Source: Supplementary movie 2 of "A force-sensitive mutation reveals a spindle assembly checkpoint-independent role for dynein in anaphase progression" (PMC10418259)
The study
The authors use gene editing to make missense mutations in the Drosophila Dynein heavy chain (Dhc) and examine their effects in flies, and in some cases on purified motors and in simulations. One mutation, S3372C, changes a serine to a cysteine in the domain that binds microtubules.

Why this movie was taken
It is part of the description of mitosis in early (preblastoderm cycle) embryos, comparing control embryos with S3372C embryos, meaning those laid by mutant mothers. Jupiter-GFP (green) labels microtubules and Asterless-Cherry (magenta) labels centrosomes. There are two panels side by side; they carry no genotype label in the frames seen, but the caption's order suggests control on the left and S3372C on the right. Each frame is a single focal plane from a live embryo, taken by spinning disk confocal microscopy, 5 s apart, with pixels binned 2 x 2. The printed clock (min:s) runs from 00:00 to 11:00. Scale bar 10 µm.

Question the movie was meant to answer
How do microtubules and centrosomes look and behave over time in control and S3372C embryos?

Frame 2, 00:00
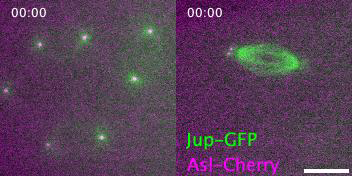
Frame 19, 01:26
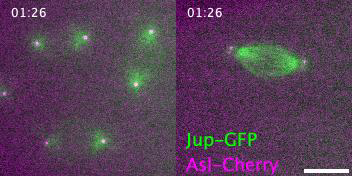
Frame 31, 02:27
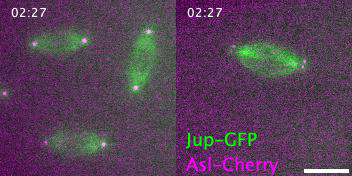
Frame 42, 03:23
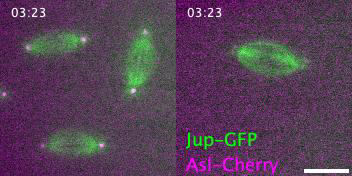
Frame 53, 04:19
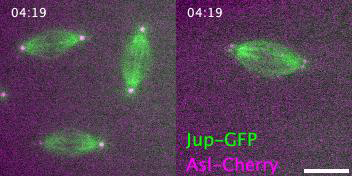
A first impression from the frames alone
Mutant centrosomes hold resolved Asterless pairs without mitotic exit, and the pairs stop at about 1-1.6 µm. Seen: two dots lie at one pole from 00:00 and at the other from 01:41, and return whenever in focus (04:19, 06:46, 09:23, 11:00). Their spacing barely grows. Control dots resolve around 06:00-08:28 and reach roughly 4-8 µm by 11:00. Established: daughter centrioles normally gain Asterless as they separate at the end of mitosis in fly embryos. Inference: centriole disengagement and Asterless loading may go ahead in an arrested mitosis, while wide separation is blocked by high mitotic kinase activity, missing interphase microtubules or weak dynein. The pairs could also be inherited from an abnormal earlier cycle. This suggests two steps of the centrosome cycle are uncoupled.

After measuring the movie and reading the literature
Arrested mutant spindle keeps paired centrosomes, already reported
In the one filmed spindle of a fly embryo stalled in mid-division by a dynein mutation, both poles carry two close dots of a centrosome protein that stay about 1.1 to 1.4 µm apart for 11 minutes, and the authors already point out these double centrosomes and suggest that the centrosome cycle has come loose from the stalled nucleus.

What cannot be settled comes first. The film holds one mutant spindle, its entry into mitosis was not recorded, and no marker tells a mother centriole from a daughter. When and why its centrosomes became double is therefore untested.

A normal spindle in the early fly embryo has one centrosome at each pole. Its mother and daughter centrioles look like one dot until they part as division ends. The first reader saw two Asterless dots at each pole of a dynein-mutant spindle stuck in metaphase.

That is really there. Both poles show two dots when in focus, and a two-spot fit accepts a pair in 74 of 129 frames at one pole and 69 of 130 at the other; the rest are mostly out of focus. Before 05:30, none of 330 frames from five control poles has dots 0.9 µm or more apart. Twenty-three pass as tighter pairs, 0.51-0.74 µm, so closer splits in controls are possible.

After anaphase, three of five control poles open at 0.28-0.51 µm per minute; a fourth stays tight until after 08:13 and then opens, and the fifth leaves view. Two pairs measured at 11:00 are about 4 and 6 µm apart. The mutant pairs go from about 1.1-1.2 to 1.35-1.4 µm in eleven minutes. Frame by frame this is a rise of 0.03 µm per minute, but counted by in-focus episode it is not significant. The pairs hardly move; whether they stop or creep is open.

Asterless normally joins a daughter centriole at about the time it leaves its mother at the end of mitosis. Two bright dots suggest that these centrosomes have gone further than their nucleus. Yet one pair is present in the first usable frame, so it may have split in this arrest or come from a faulty earlier cycle. Nor does the film show what restrains the pairs: control pairs also open only after anaphase.

The authors have reported the core. The legend to Fig. S4C, made from this movie, tells readers to note two centrosomes at each pole; Fig. S4B puts that arrangement at roughly 8% of 119 fixed mutant spindles and none of 30 controls. The text proposes that failure to reach anaphase uncouples mitotic from centrosome cycles, and the journal version repeats this. In human cells, delayed mitosis gives early disengagement with two Asterless-family foci, mostly still close.

What is left is a set of spacing measurements from one spindle, with no second movie able to repeat them. Filming mutant embryos from mitotic entry with a mother-centriole marker would decide when the pairs form.

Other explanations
1) Pairs formed before this arrest, after a failed earlier division or as extra centrosomes carried in: about 0.3. For: pair present at frame 2; missing, supernumerary and detached centrosomes are common in the mutant. Against: a symmetrical two-plus-two is what splitting one normal pair at each pole would give (inference). Not excluded.
2) Full re-duplication in the arrest, each dot being a mother with a new daughter: about 0.15. For: poles with more than two bodies exist in fixed embryos. Against: never more than two dots here, but an unlabelled daughter would not be seen. Not excluded.
3) Normal metaphase pairs merely better resolved in the mutant: about 0.03. Against: 0 of 330 control pole-frames reach 0.9 µm, while the same fit does resolve control pairs after anaphase. The 23 closer control fits (0.51-0.74 µm) leave tight control pairs possible.
4) Focus, noise or compression artefact: about 0.02. Against: similar spacing returns after each focus loss at both poles.
Rivals 1 and 2 overlap with the broad explanation. What limits the spacing (Cdk1 activity, lack of interphase microtubules, weak dynein, clustering) is untested. Controls open only after anaphase, so restraint is expected in any arrested mitosis.

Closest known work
Nearest opened: PMC10418259 (source, passages) and its journal version PMC11215527 (passages): same movie, same double centrosomes, same uncoupling idea. Left as new: only the spacing-versus-time numbers for one spindle.
PMC5474744 (opened): human RPE1 cells delayed in mitosis show precocious disengagement, CEP152/Asl on both centrioles, most pairs staying close through HSET; needs separase and APC/C. Differs: human cells, drug-induced arrest, mechanism tested.
PMC4046630 (opened): in fly embryos Asl enters daughters as they separate at the end of mitosis. Differs: normal cycle.
PMC9210305 (opened): control fly centrosomes about 4.4 µm apart in cycle-13 prophase; cen mutants separate more slowly. Differs: no metaphase arrest.
PMC3154958 (opened): free centrosomes in fly embryos can come from detachment or duplication independent of nuclei.
Not opened: McCleland and O'Farrell 2008 (PMC2698964, seen only as a citation; title says cyclin RNAi uncouples nuclear and centrosome cycles). Vidwans et al. 1999 on fizzy and centriole disengagement is recalled from memory and was not found; a lead only.

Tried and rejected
Simple peak counting (threshold below the noise maxima; replaced by two-Gaussian BIC fits). Repeated frames: none. Dot brightness as cause of the spacing change: no correlation. Hidden pairs at the same spacing in control metaphase: 0 of 330. A firm claim of slow growth: dropped, not significant by in-focus episode. A uniform control opening rate: dropped, 3 of 5 poles only. Pairs in Movies 1, 3 and 4: no centriole marker. Late control separations come from rounded, hand-paired peaks and are approximate.

